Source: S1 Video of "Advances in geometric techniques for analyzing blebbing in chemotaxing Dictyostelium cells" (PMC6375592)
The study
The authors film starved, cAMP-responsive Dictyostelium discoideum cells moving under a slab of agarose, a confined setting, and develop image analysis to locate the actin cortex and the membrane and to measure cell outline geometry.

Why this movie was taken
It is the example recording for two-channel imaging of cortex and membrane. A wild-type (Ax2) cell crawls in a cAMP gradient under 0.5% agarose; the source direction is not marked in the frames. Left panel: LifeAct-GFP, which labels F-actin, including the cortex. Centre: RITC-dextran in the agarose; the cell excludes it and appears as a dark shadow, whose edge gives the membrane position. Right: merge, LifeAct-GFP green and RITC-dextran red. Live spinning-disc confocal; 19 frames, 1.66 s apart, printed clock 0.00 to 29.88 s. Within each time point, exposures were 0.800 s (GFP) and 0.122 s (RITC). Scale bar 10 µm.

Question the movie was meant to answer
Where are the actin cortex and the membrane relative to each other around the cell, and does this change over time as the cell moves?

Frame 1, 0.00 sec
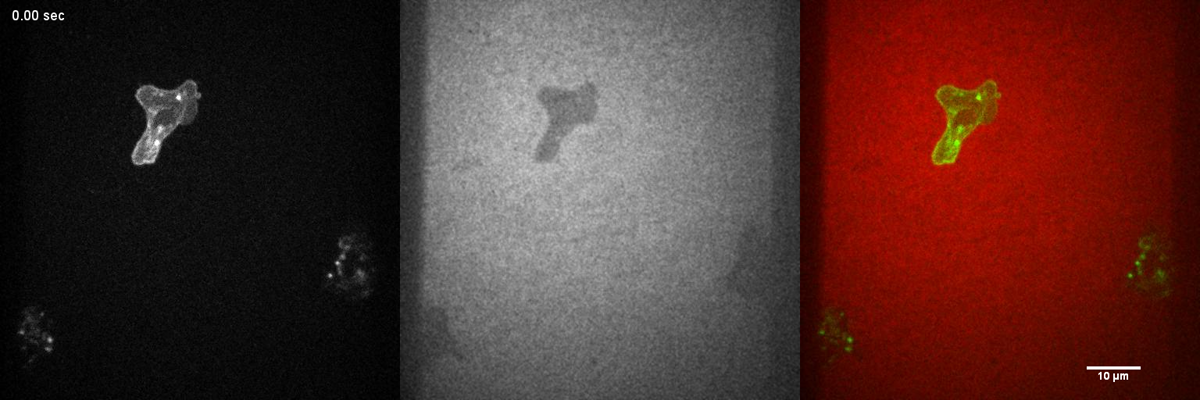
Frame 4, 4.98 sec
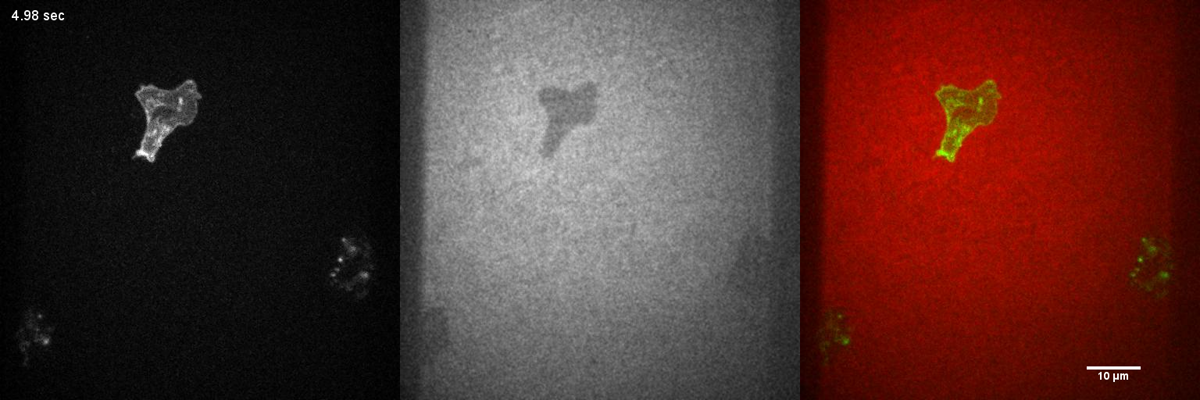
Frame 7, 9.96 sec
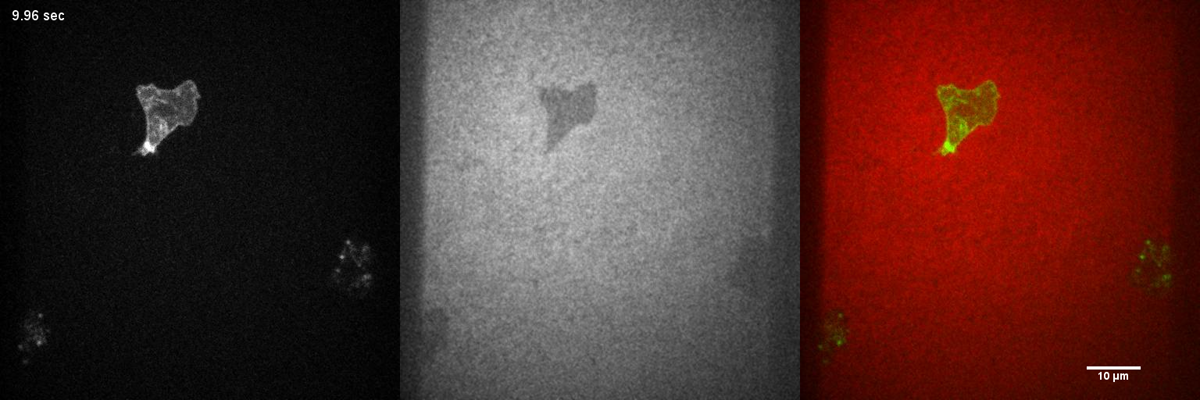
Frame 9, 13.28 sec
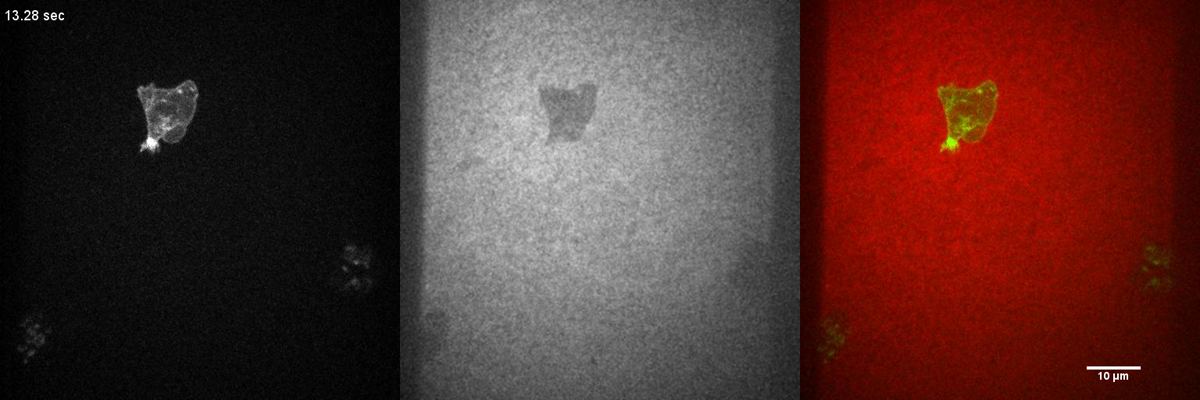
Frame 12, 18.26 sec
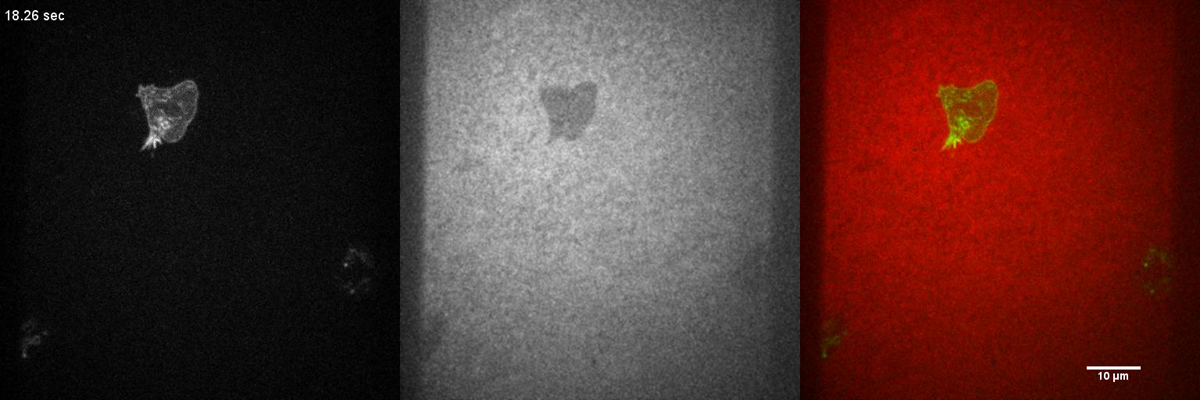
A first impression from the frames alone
Both blebs form on one flank, while other concave edges never bleb. Seen: the two clear blebs occupy the same side of the cell. The opposite flank and the edge between the broad end's two corners are also concave or nearly so, yet their LifeAct rims never part from the shadow. Known: in other Dictyostelium work concavity favours blebbing. Inference: concavity alone does not select the site here. Weaker membrane-cortex tethering, a thinner cortex or side-to-side polarity may set which concave edge fails.

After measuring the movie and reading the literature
Two blebs on one side, probably chance
In this one crawling amoeba both of its two membrane blisters did lie on the same side while two other inward-curving edges stayed intact, but two events cannot show a side preference, at least one other cell blisters on both sides, and earlier work already says that inward curvature alone does not decide the site.

What cannot be tested comes first. The cell made only two blebs, only one opened on film, the cAMP source is unmarked, and no linker or myosin marker was imaged. No cause can be shown.

A Dictyostelium cell squeezed under agarose can push forward when its membrane peels off the actin cortex and balloons out. The first reader saw both blebs on one flank while other concave edges never failed. The picture is right. Bleb 1 is already open on the right flank in frame 1; bleb 2 opens beside it in frames 8-9, 8.2 um2 and 2.2 um deep. A test that finds this opening (+0.63) stays at or below +0.06 on the left flank and top edge in all 19 frames.

The interpretation is only partly supported. Over 3 um the bleb-2 region is more bent than the left flank in every frame and about as bent as the top; over 5.2 um the top is deepest. The top edge therefore shows, in this one cell, that concavity is not sufficient. LifeAct gives no sign of a thinner cortex: 110 at the site, 113 left, 84 top, though brightness is not strength.

I had favoured a notch left by bleb 1 as the trigger. That did not survive. The footprint is concave on average (84th percentile of the outline), but its deepest point is only at the 50th, and in the other movies 5 of 11 separate openings touched earlier growth against 4.5 expected by chance.

Side preference is mixed across three other cells: one blebs on both flanks (2 versus 2), one has both large flank blebs on one side (2 of 2), one gives a single flank bleb. A still of another cell in 0.5% agarose has bulges on both flanks (S3 Fig). With two flanks and independent placement, two blebs share one half the time. Chance under a loose concavity bias is the least costly reading, about 60%.

Much of this is printed. Figs 2-4 plot bleb 2, and S1 and S2 Figs use this cell's concave top edge as the non-blebbing control. Table 1 gives 51% of blebs on concave segments against 26% of random ones. PMC5532237 states that some concave regions, such as uropod flanks, do not bleb, and adds a front-to-back talin gradient. What is left is one anecdote about sides. Deciding it needs many cells with a talin or myosin marker and known gradient, comparing flanks matched for curvature.

Verdict: real sighting, known principle, too few events for a side preference.

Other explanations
(a) Bleb 1's shoulder makes a notch that nucleates bleb 2, about 12%. For: adjacency in this cell; 3 um sagitta deepest or near deepest of the three edges. Against: no excess adjacency, 5 of 11 against 4.5 expected; footprint maximum only 50th percentile. n=1 here. (b) Left-right polarity, local tension or myosin clusters, about 10%. For: top edge is concave yet holds; other4 2 of 2; myosin clusters near blebs are published. Against: other3 2 versus 2; no marker. (c) Front-to-back linker gradient, about 8%. For: published. Against: bleb 2 is beside the tail while the opposite flank at similar axial level and the broad end hold; gradient direction unmarked. (d) Thinner cortex, about 3%. Against: LifeAct 110 at the bleb-2 region, 113 left, 84 top; brightness is not strength, so weak evidence. (e) Missed brief or sub-0.4 um gaps on the other edges, about 4%. Against: no bulge there, and the same measure finds bleb 2. Remainder unknown.

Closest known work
Nearest: PMC5532237 (opened at passages). Same: Dictyostelium under agarose; concave regions exist where blebs do not nucleate, such as uropod flanks; geometry alone predicts sites under 2% but less well under 0.7% agarose; a front-to-back talin gradient is measured. Differs: front-back and not side-to-side. Left as new: only the anecdote of one cell whose two blebs share a flank, without a shown cause. PMC9037949 (opened at passages): nucleation at highest membrane energy within the bleb neck, at least one myosin cluster at the front in 78% of blebs; no flank comparison in the passages read. PMC6375592, source (opened): concavity bias and this same cell. PMC12699424, PMC12869658, PMC5051935 (not opened; search openings only). PMC3926958 (tried from memory, not in the collection): untested.

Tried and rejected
Notch-by-first-bleb as main explanation: demoted after a check. Thin cortex: pre-bleb LifeAct not lower than the left flank and higher than the top. Front direction from centroid shift (1.0 um right, 1.45 um up): dominated by tail retraction. Neighbour motion as gradient clue: those cells fade. Dark-pixel count outside the mask: swamped by noise patches, replaced by a band measure that finds bleb 2. Arc/chord per edge: by it the top exceeds the bleb-2 footprint (about 1.09-1.11 against 1.05-1.08 in frames 2-7), but edge lengths differ, so equal-span sagitta was used. 0.8 um curvature minima favour the neck or the top, 1.5 um favours the top. First detector failed on greyscale input; the fixed one also picks up pseudopod growth (other4 frames 2-5) and touches the crop edge in other2 and other4 in some frames, so counts are approximate and hand-filtered. Searches for bleb-next-to-bleb and lateral asymmetry found no direct match.

